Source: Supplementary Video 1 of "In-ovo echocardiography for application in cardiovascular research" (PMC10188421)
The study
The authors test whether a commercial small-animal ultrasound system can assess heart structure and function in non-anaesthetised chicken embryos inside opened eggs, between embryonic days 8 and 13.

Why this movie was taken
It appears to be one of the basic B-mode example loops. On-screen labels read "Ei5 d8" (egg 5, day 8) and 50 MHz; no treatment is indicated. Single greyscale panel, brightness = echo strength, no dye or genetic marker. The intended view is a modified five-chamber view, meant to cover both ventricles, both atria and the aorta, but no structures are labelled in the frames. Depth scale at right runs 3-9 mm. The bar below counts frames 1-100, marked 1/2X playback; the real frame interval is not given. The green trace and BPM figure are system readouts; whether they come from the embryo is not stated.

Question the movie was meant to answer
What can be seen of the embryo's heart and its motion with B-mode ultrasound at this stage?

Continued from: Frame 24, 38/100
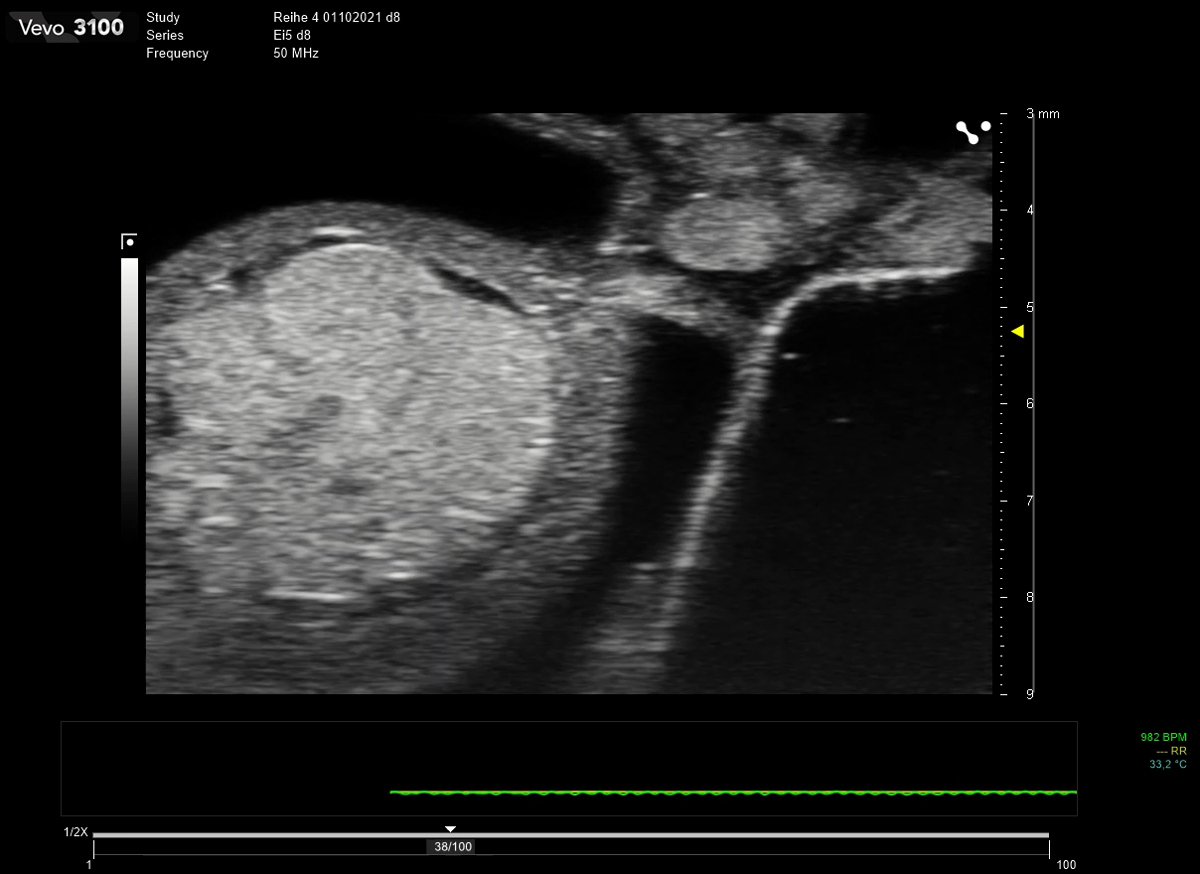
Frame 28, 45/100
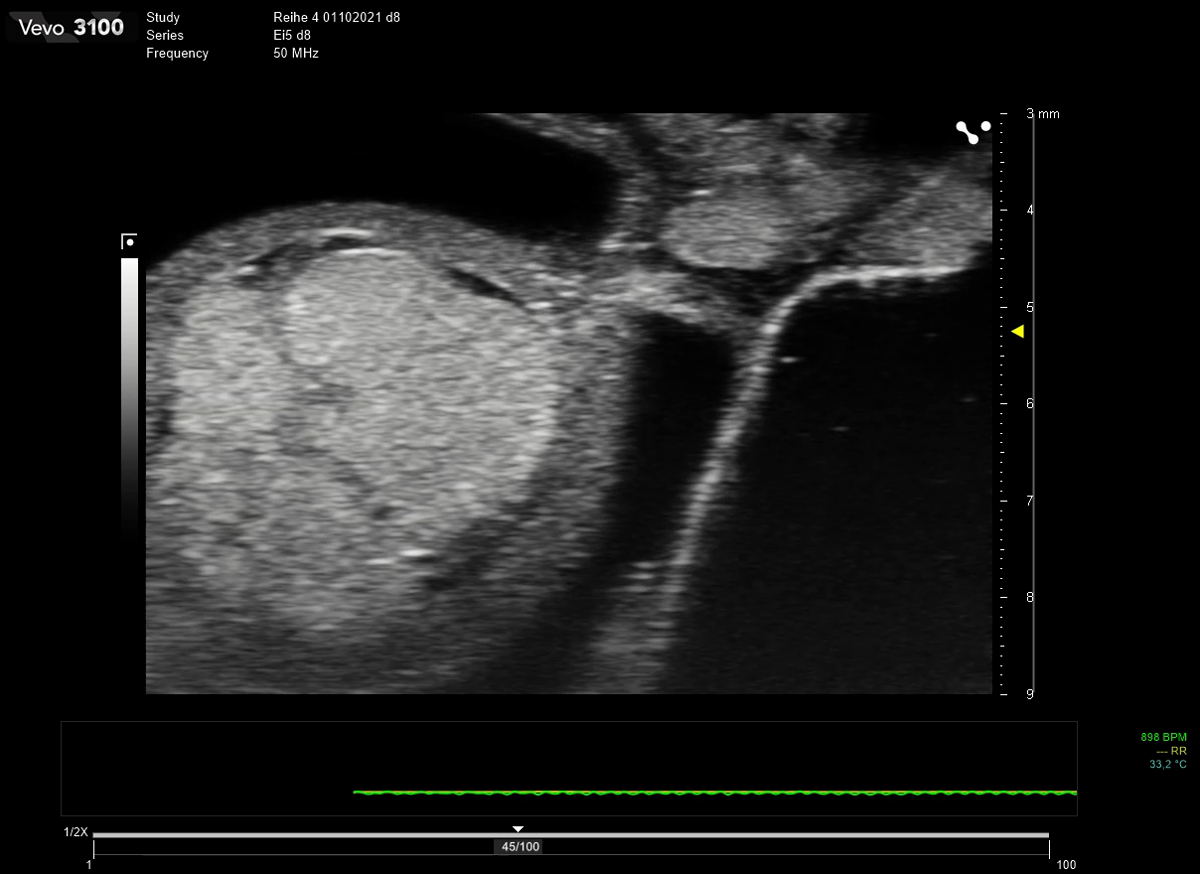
The heart is repeating the sequence seen at 12-18/100: the neighbour refills while the largest compartment is only just starting to shrink. Already by 40/100 the neighbour brightens and rounds up toward the body wall, with a dull seam, probably myocardium, separating it from the still-full superficial lobe. Only later does the large compartment give way, its lower flank tapering and the lobe's side facing the neighbour drawing in by about 0.2 mm.

That order supports the neighbour as an atrium relaxing and taking in venous blood before ventricular emptying is obvious. It also answers my puzzle at 18/100, since refilling need not draw on the lobe.

Below the central tissue, an oblique dull band comes to bound the large compartment. Beyond it the strong deep-border echo is lost by 43/100, and even, blood-like speckle extends deeper. A second chamber, perhaps the other atrium, may be filling behind atrioventricular tissue, but no valve is resolved and rotation through the plane could contribute.

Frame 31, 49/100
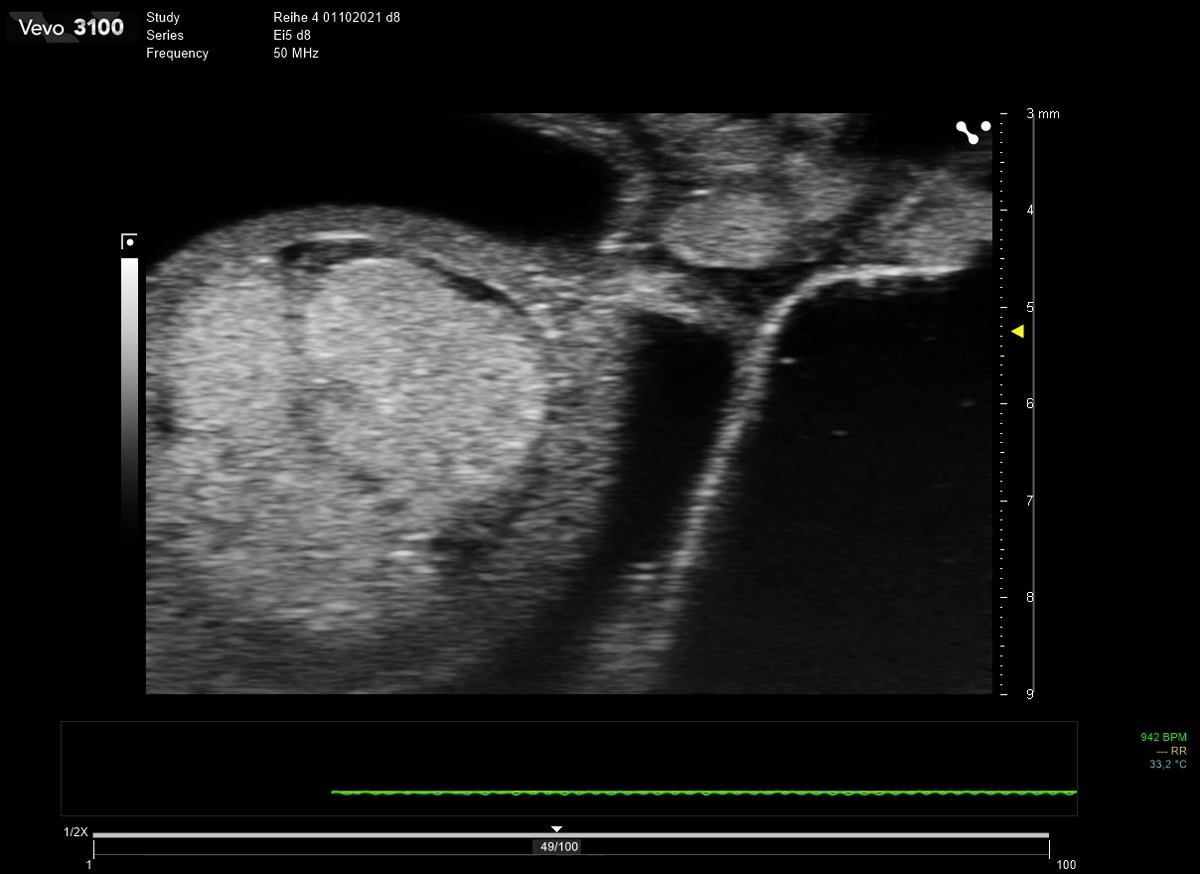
The presumed ventricle now contracts clearly while the presumed atrium keeps filling, repeating 19-23/100 about 26 clock frames later. This second emptying makes a regular beat more convincing. The large compartment narrows by roughly 0.3 mm, mostly on the side facing the atrium. Its outer flank also pulls away and its top sinks about 0.13 mm, while the atrium broadens and rises. Ejection would explain this, though no outlet vessel or aorta can be followed to confirm it.

The body wall over the heart sinks with it by about 0.04 mm, so it follows the beat rather than staying fixed. The rest of the space released opens as a crescent beneath it, probably pericardial fluid. A dark pocket forms along the deep flank, where fluid and thickening wall may both contribute. The seam darkens again where it meets that crescent, so a shallow atrioventricular groove, opening as the ventricle shrinks, now seems likelier than tissue alone.

The paired deep echoes shift about 0.1 mm toward the body wall. They could mark moving heart wall, perhaps drawn by contraction, but rotation through the plane could add to this.

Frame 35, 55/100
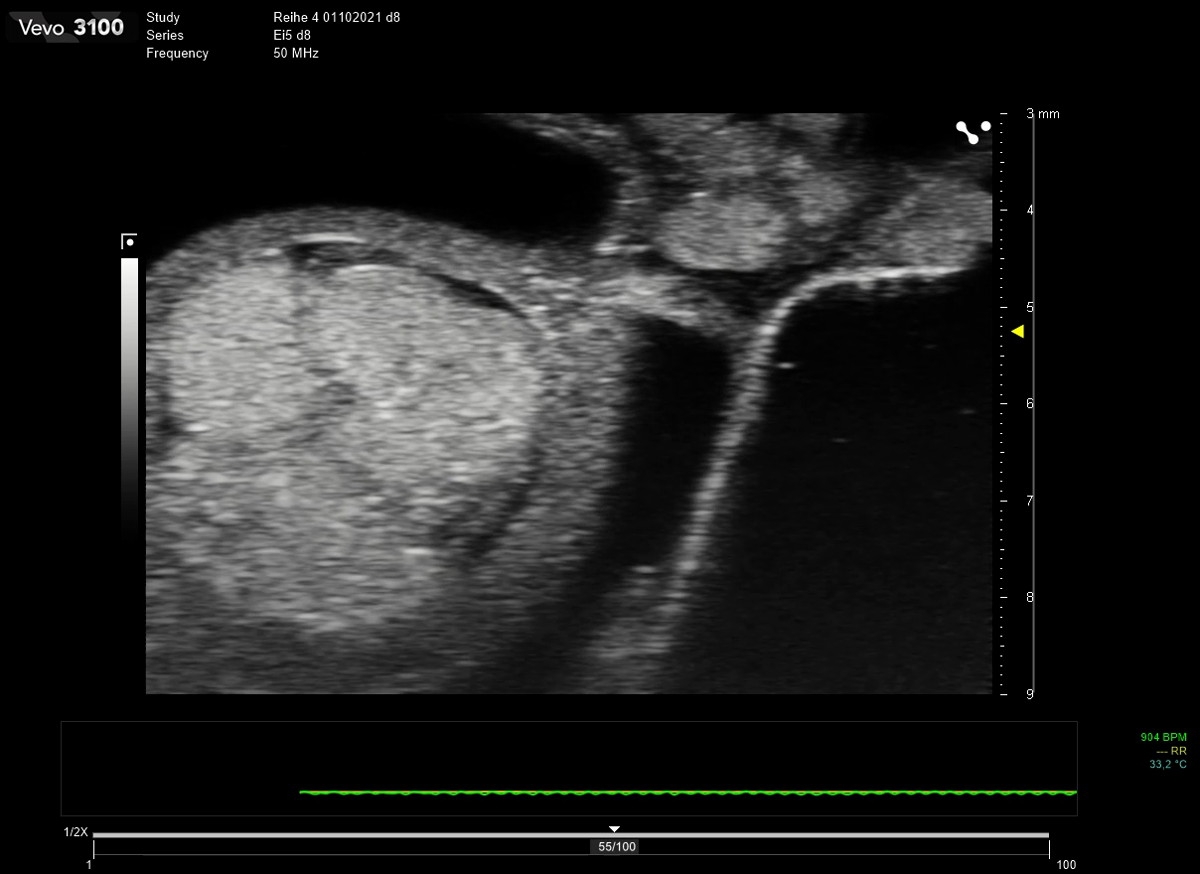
The presumed ventricle finishes its contraction while the presumed atrium goes on filling, as at 23-29/100. Its outer edge and lower flank draw in by a further 0.1 mm up to about 52/100, then hold, and its top sinks by about 0.05 mm. The atrium broadens by slightly under 0.1 mm, pushing the seam over and reducing it to a thin, dull line. This fits ejection running on and then ending before relaxation, though no outflow is visible.

The curved line of strong echoes under the superficial lobe returns at 52/100, as it did late in the earlier emptying. A septum or chamber wall between the lobe and the cavity beneath it would reappear this way. Both parts shrink together, so they may be the two ventricles.

Deeper in the heart, the small dark clefts give way to even, blood-like speckle by 54-55/100, and an oblique dull band again separates this from the ventricle. A second atrium filling behind atrioventricular or cushion tissue remains my guess, with through-plane rotation as the alternative.

The central tissue also arches at 51-52/100, then compacts. Arching during emptying means it cannot by itself mark a new beat, as I implied at 35/100; the repeated volume changes are better evidence.

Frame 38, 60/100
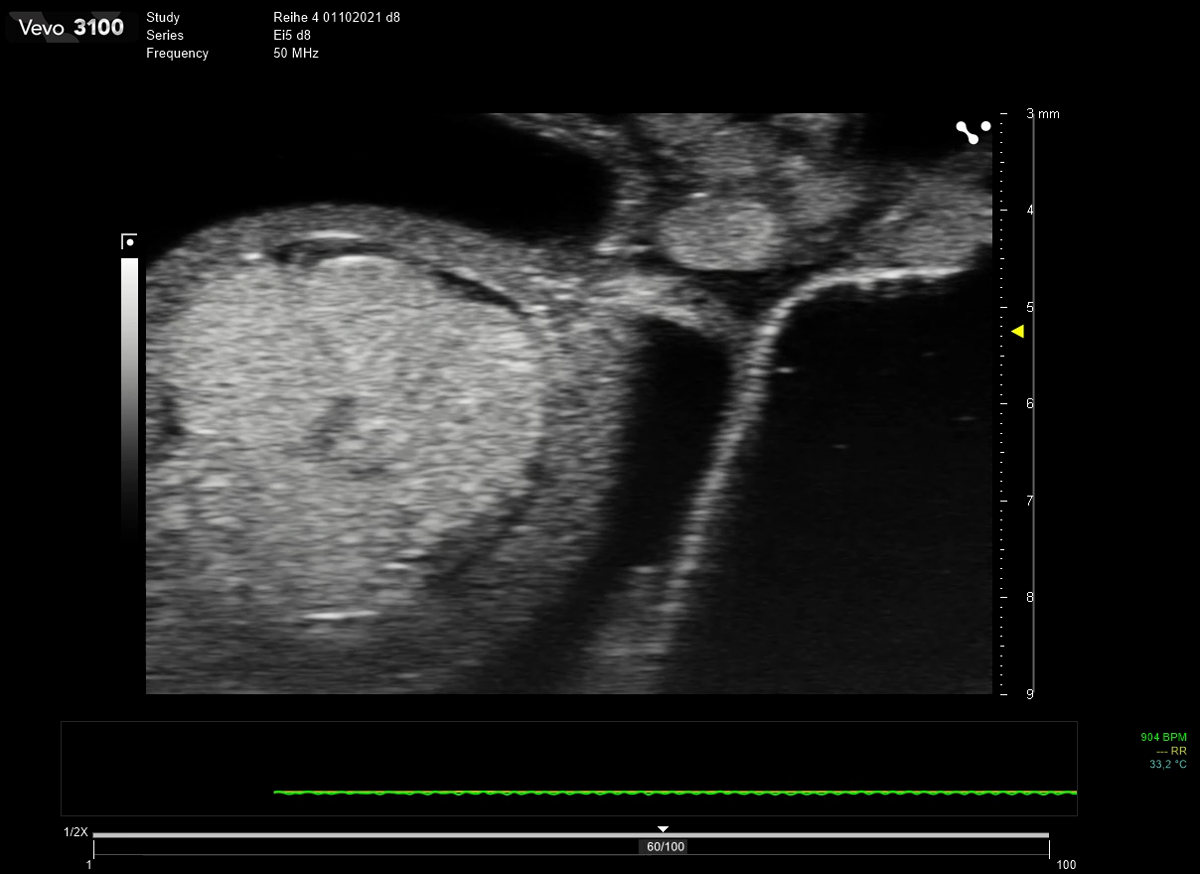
The presumed ventricle has passed from ejection into relaxation and is refilling, repeating the turn at 29-35/100 about 26 clock frames later. Its top rises roughly 0.1 mm, nearly half of it shared with the body wall, which lifts too. By 59-60/100 its tapered lower flank is filling out against the echo-poor gap. Fluid still lies over its shoulder, so filling looks incomplete.

The presumed atrium stays full. Between 57/100 and 59/100 the seam beside it and the dull band below the ventricle fade, leaving almost continuous blood-like speckle around a compact central patch. Opening atrioventricular passages could join the chambers this way, with the patch as cushion or septal tissue, but walls rotating out of plane would look the same.

The deep-border echo sharpens and brightens at 59-60/100 but has hardly moved, perhaps as the deep chamber's wall turns to face the beam.

In day 4-5 chick embryos, the ventricle expands mostly while the atrium contracts (PMC8298253), so this modest gain is probably the passive phase before it.

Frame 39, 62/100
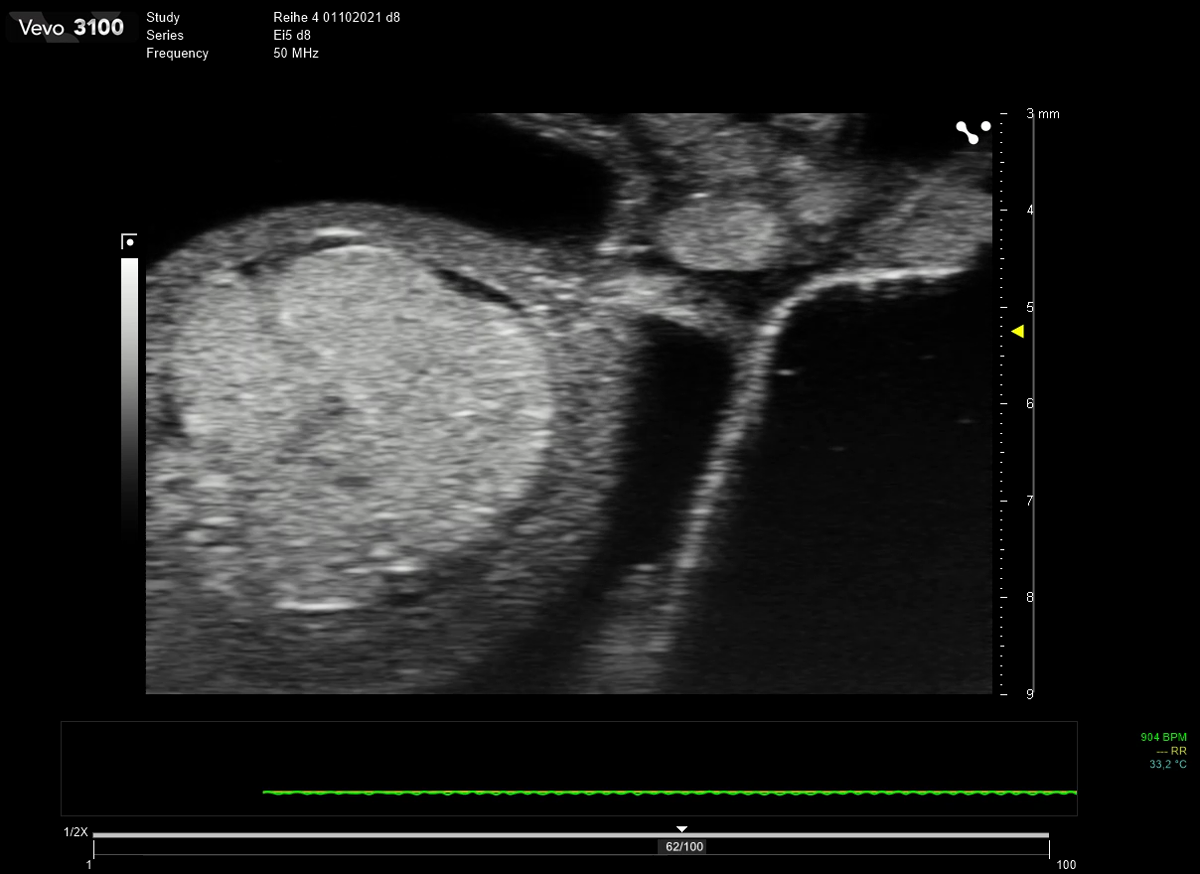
The presumed atrium now contracts and the presumed ventricle fills fastest, the third time this exchange appears, about 26 clock frames after 36-38/100. Within two clock frames the atrium's border with the ventricle draws in by roughly 0.3 mm, leaving duller tissue, probably its thickened myocardium, under the body wall. The ventricle gains at the same time. Its superficial lobe rises about 0.1 mm and regains a distinct rounded border, and its tapered lower flank swells outward by about 0.2 mm, largely closing the echo-poor gap there.

That is as much as the ventricle gained over the previous five clock frames, so filling quickens when the atrium contracts. This supports atrial contraction as the main filling step. Fluid is presumably squeezed from the flank, though some remains over the ventricle's shoulder.

The deep-border echo moves about 0.1 mm toward the body wall in the same two frames, as it did at 9-12/100 and 35-38/100. If the deeper chamber is a second atrium, its wall would be drawing in with the first. The paired echoes nearer the ventricle instead move inward during ejection, so the two sets probably mark different walls. No valve opening is resolved, and rotation may exaggerate the exchange.

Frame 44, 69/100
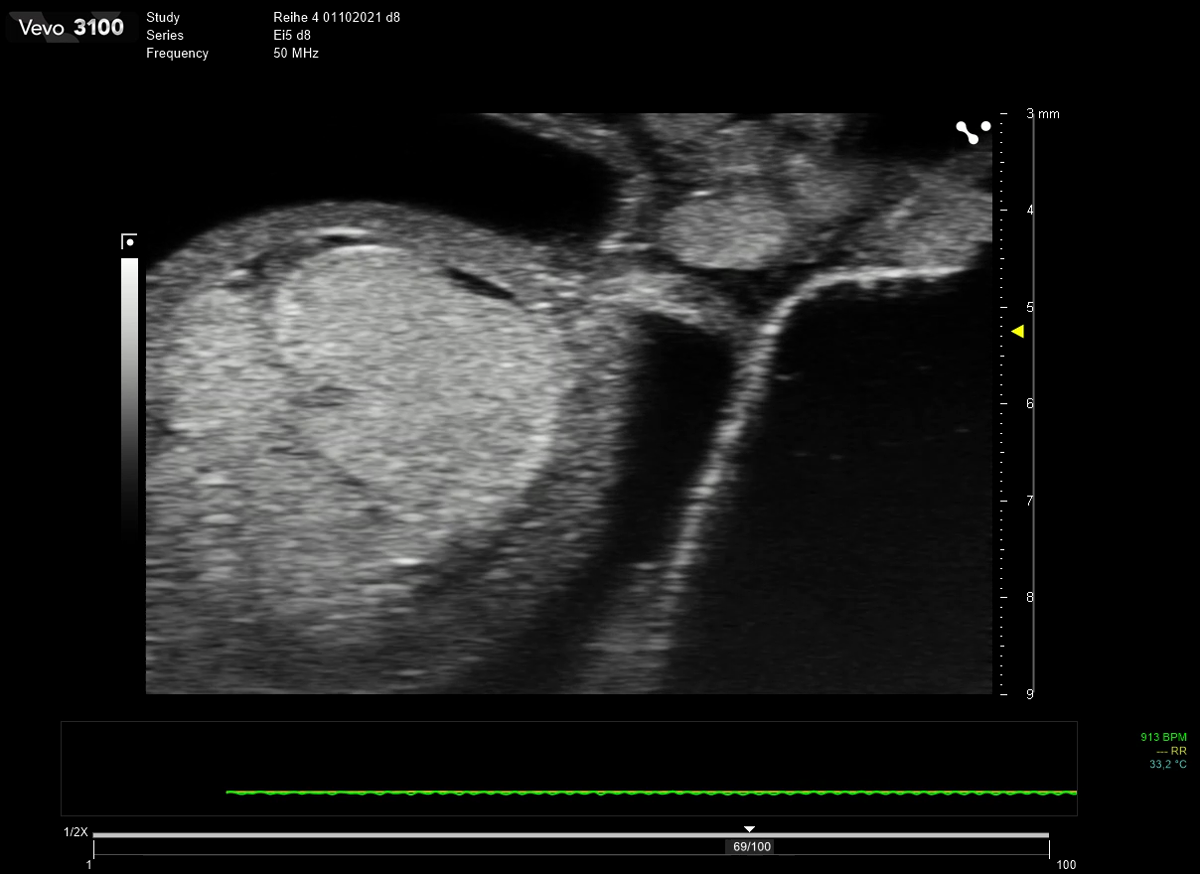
The presumed atrium finishes contracting and begins to refill while the presumed ventricle reaches its fullest, repeating 12-18/100 and 38-45/100. The atrium is smallest around 63-66/100, with duller, probably myocardial, tissue between it and the body wall. The deep-border echo is also nearest the body wall then, about 0.15 mm further in than at 62/100, with a dark space opening behind it. The two presumed atria therefore seem to contract together. By 68-69/100 the first rounds up and broadens beside a clear seam, and blood-like speckle deepens in the other as its border echo fades.

The ventricle's superficial lobe stays round, but its lower flank draws in by about 0.15 mm at 68-69/100, so ejection is probably just starting there.

Between 66/100 and 69/100 the central tissue, briefly a broad wedge, compacts into a small patch, and a thin oblique dark line runs from it along the ventricle's deeper side. A similar boundary has now appeared around full ventricular volume in three beats and faded twice as refilling began. That timing fits atrioventricular cushions closing before ejection better than a random change of section, though leaflets remain unresolved and rhythmic rotation could mimic it.

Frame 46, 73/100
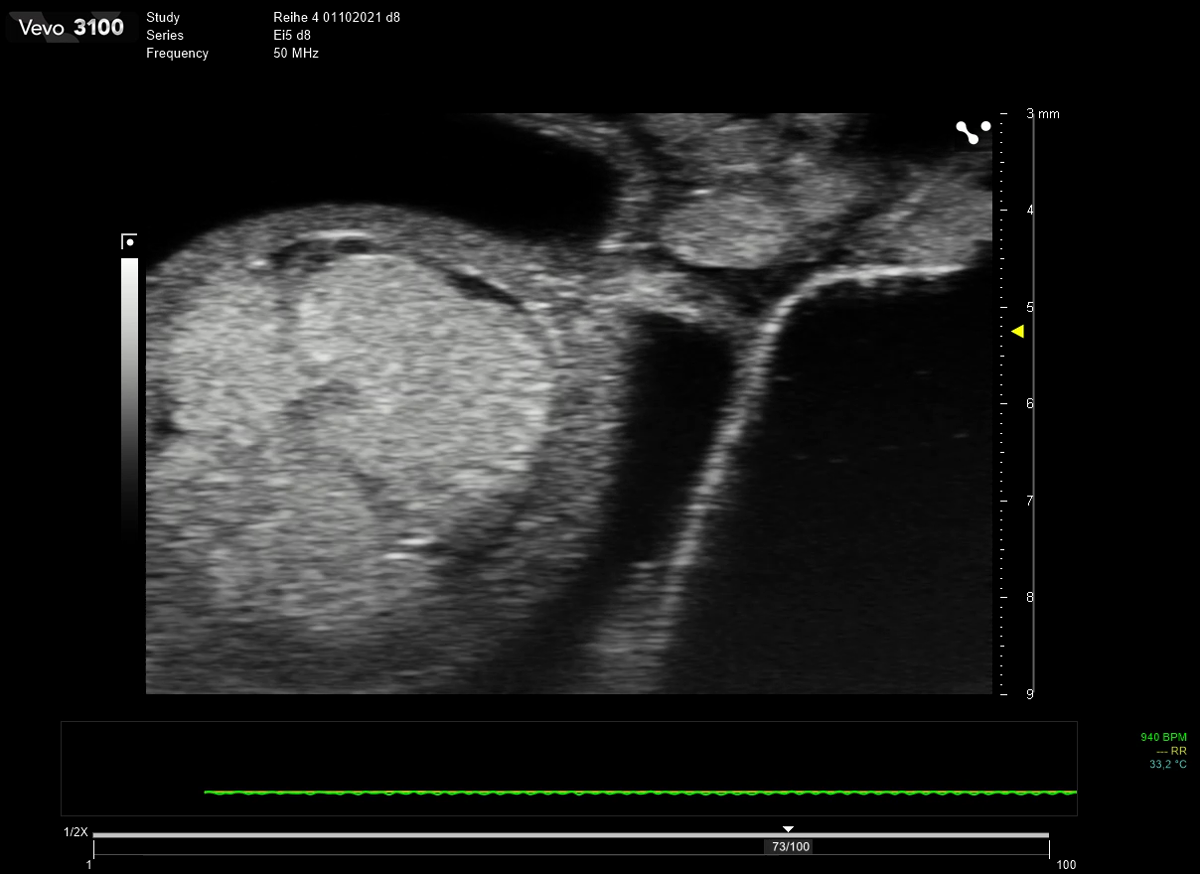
The presumed ventricle ejects for a third time while the presumed atrium keeps filling, about 25 clock frames after the contraction at 46-48/100. Its myocardium draws in from both sides, narrowing the blood-bright cavity by roughly 0.4 mm. About three quarters of this is on the side facing the atrium, and most of the lower-flank retreat is done by 71/100. The atrium broadens against a darker seam, and pericardial fluid again spreads beneath the body wall.

A deeper chamber is now the clearest it has been. By 73/100 even, blood-like speckle has a rounded border facing the ventricle, set off by a dull band running from the central tissue, which arches as it did in earlier emptyings. Filling during ventricular contraction behind that band, after its deep wall drew in with the first atrium, strengthens my guess of a second atrium, though rotation could bring the chamber into view.

The seam and the dull band both move toward the ventricle as it shrinks, and the paired echoes shift about 0.1 mm nearer the body wall where the deep chamber's border meets the ventricle. Together they may mark an atrioventricular plane pulled by contraction.

